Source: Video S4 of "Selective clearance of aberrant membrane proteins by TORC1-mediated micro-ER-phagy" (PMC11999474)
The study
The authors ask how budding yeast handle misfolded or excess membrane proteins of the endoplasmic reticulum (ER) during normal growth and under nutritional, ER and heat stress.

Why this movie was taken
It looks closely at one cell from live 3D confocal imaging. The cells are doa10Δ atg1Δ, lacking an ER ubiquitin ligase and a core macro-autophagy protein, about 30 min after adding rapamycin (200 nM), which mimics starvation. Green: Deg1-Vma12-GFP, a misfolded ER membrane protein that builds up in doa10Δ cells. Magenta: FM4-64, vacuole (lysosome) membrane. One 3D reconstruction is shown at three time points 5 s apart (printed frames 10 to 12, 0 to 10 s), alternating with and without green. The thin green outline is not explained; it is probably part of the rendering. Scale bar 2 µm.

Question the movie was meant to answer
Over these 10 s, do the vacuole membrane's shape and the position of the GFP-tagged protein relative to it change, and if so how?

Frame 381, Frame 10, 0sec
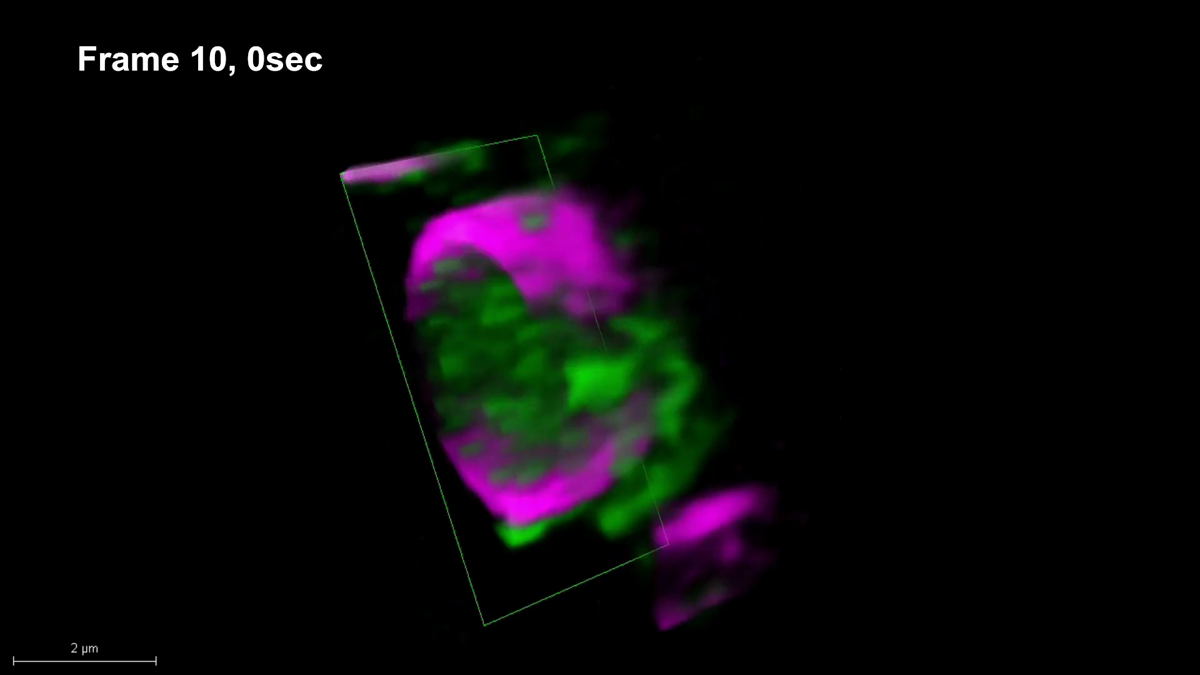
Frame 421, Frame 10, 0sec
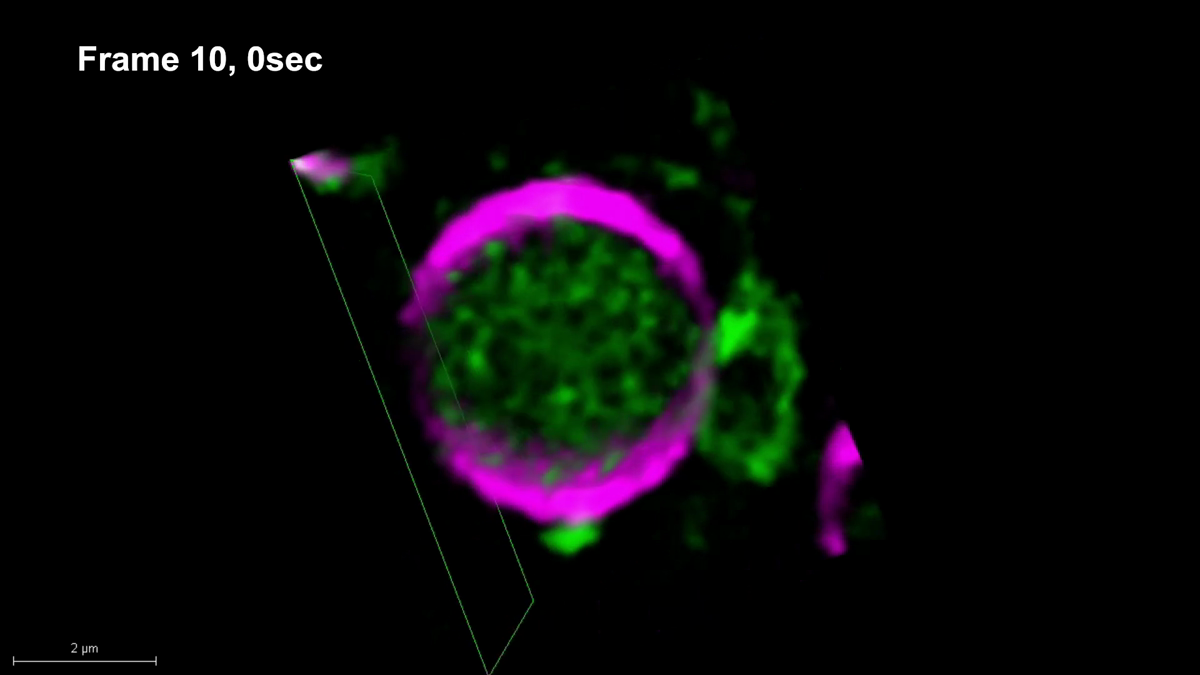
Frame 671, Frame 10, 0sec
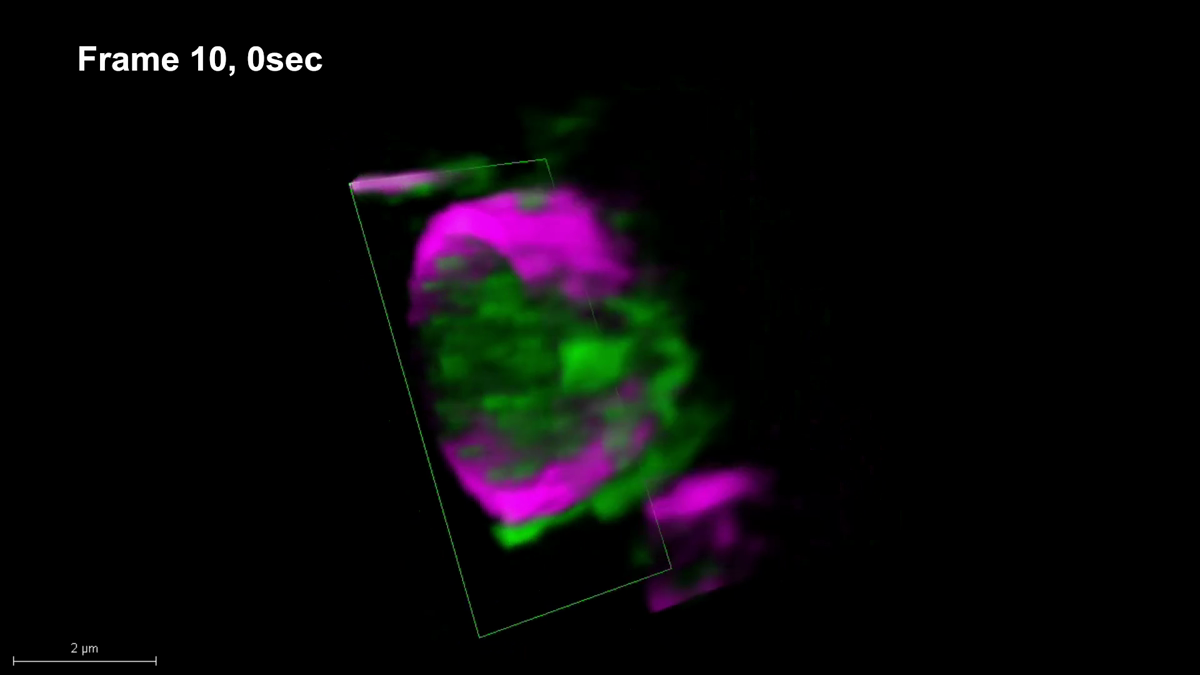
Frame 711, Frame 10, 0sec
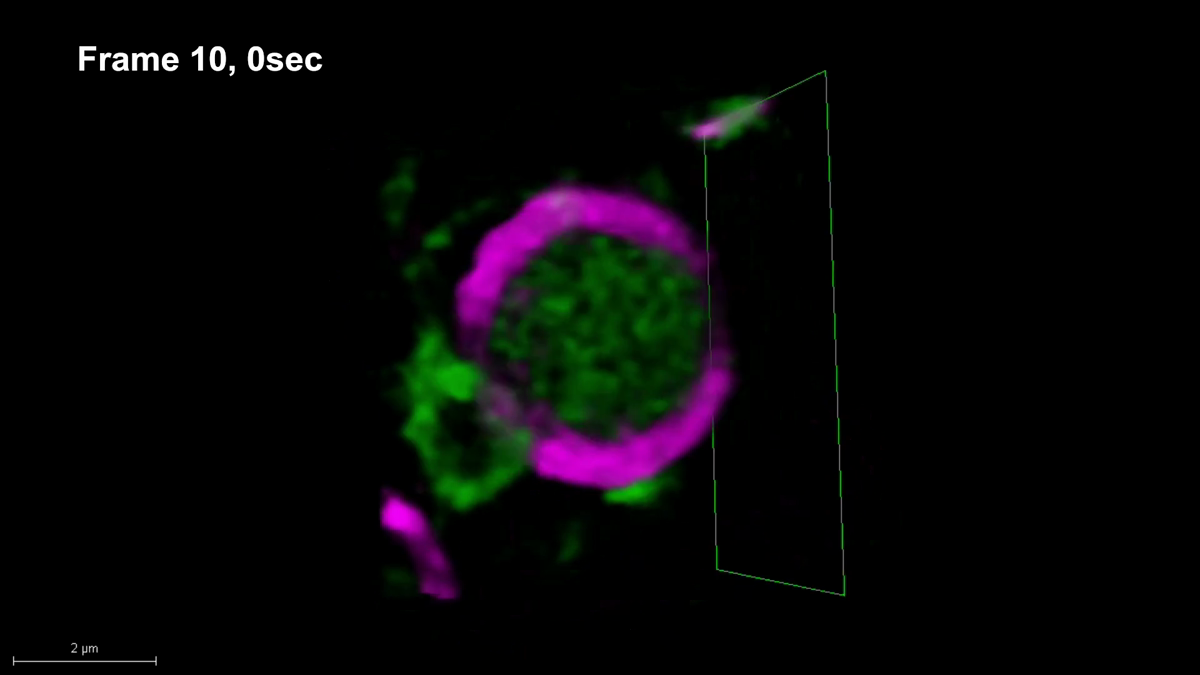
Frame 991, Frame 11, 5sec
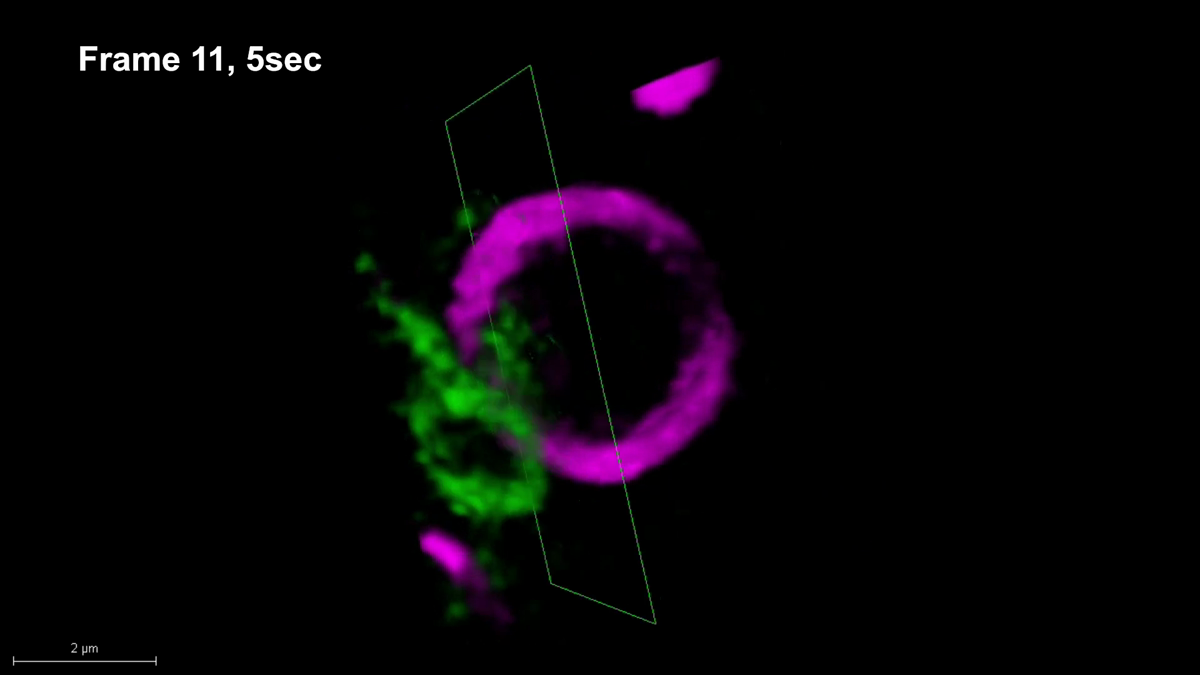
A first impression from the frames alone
A persistent bright Deg1-Vma12-GFP body at one nucleus-vacuole corner, which at 5 and 10 s seems to reach across the vacuole wall: the best candidate microautophagy site. Seen: a bright GFP patch sits at this corner at 0 s, a GFP arm crosses the FM4-64 line there at 5 s (frames 1101-1206), and a compact body with a tapered inner end abuts or bridges the wall at 10 s (frames 1891-1903). It stays bright at 10 s while the rest of the probable nuclear envelope fades to about a third. Against entry: GFP-free views (about 508, 1269, 2030) show a continuous, thin wall, and edge-on views draw the body out along the depth. Known: ER can enter vacuoles by invagination without core Atg proteins in ER-stressed yeast, and piecemeal microautophagy of the nucleus uses nucleus-vacuole junctions but normally needs Atg proteins. Inference: misfolded membrane protein may be concentrated at a contact that feeds vacuolar uptake even without Atg1. Stacked ER at a tether is the simpler alternative.

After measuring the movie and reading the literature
Bright ER dot stays outside the vacuole
In one yeast cell treated with a starvation-mimicking drug, a bright dot of misfolded ER protein sits where the probable nucleus touches the vacuole; the authors present this contact as a site of entry, but in a longer movie of the same cell the dot is still outside the vacuole wall in all 9 time points over the next 40 seconds.

Limits first. This is one cell, seen in processed 3D renderings. Raw planes, a neutral ER marker and a junction marker, which the entry claim needs, are not available.

The cell carries a misfolded ER membrane protein and has had rapamycin for about 30 minutes. Its GFP forms a ring, probably the nuclear envelope, against one large vacuole. The first reader saw a bright body at one corner of the contact and thought it reached through the vacuole wall.

The body is real, at 3 of 3 time points, and outlasts the ring. The new crossing is not confirmed. In 3 of 3 front views its peak lies about 0.25-0.28 µm outside the membrane peak. In 3 of 3 back views GFP overlaps the wall, but already at 0 s, and where the stain is as weak as on the opposite side without ER.

A longer movie of the same cell, file 12, gives the later fate. In 9 of 9 volumes over the next 40 s the dot is outside the wall, and no inward bend above 2 SD is measured. That test was not calibrated on a known invagination, so a small one could be missed. Against this reading, a faint GFP bridge joins dot and wall in 5 of these 9 volumes and is gone at 90 and 95 s. It may be a tether, blur, or a route for material too small to follow.

Loss of ring signal does not prove uptake: a vps27Δ cell loses about nine-tenths of its GFP without visible vacuole filling. An untreated cell does not fade steadily, so bleaching is not shown to be the cause here either. Brightness swings several-fold between 5 s volumes and is partly shared by ring, lumen and a neighbour. Over the whole series the lumen still rises about four-fold, and one CMAC-labelled cell shows GFP going in. The paper's general claim of delivery is not challenged.

The paper already shows this spot: Fig. 4B boxes it as entering cargo, and Fig. S2B puts arrows at the lower end of the contact in these frames. ER uptake by vacuole invagination without core Atg proteins, and misfolded proteins at nucleus-vacuole junctions, are known.

Seen: a persistent dot outside the wall, in one cell. Untested: what holds it there, and whether it feeds uptake. What is left is a caution about one published example, not a new route.

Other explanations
1. Entry site at this contact, as the paper proposes (about 25%). For: boxed and arrowed by the authors in this cell; lumen fills over the series; GFP bridge in 5 of 9 volumes; another cell shows entry. Against: the dot itself does not go in, 9 of 9; no invagination resolved. Small buds leaving it between 5 s volumes, with the dot as residue, are not excluded.
2. Inclusion at a nucleus-vacuole junction, like JUNQ (about 5%). Position fits; no marker, and the cargo is an ER membrane protein.
3. Display effect without a distinct body (about 5%). Against: the dot is found in 9 of 9 volumes through large gain swings.

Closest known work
Nearest: PMC11999474 (source, opened): same cell, same contact, read as entry. Left as new: only that the dot is still outside 40 s later, in one cell.
PMC4163648 (opened): ER whorls enter the yeast vacuole by invagination without core Atg proteins and without needing NVJ1; differs in trigger (ER stress) and method (electron microscopy).
PMC11372896 (opened): misfolded soluble proteins gather at nucleus-vacuole junctions, and it cites ESCRT-mediated entry of the nuclear inclusion; differs in cargo and heat stress.
Not opened, abstracts only: PMC7542719 and PMC6744375 (ESCRT and TORC1 in microautophagy), PMC7352367 (nucleophagy review).

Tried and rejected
First ellipse fit failed in 5 of 6 frames; replaced by a ray-based fit. Gap specific to the contact: rejected, opposite wall as dim. Crossing new at 5 and 10 s: rejected, same overlap at 0 s in the back view. FM4-64 coat around the body: not supported, constant ratio to GFP. Ring fading as proof of uptake: rejected (file 16). No bridge at all to the wall: rejected, present in 5 of 9 later volumes. Before about 40 s the automatic tracker in file 12 follows the ring, and the 0 and 20 s wall positions (163 px) are wrong, so only 55-95 s is used for the fate. No invagination known to be real was run through the deflection test, so a small one could be missed.

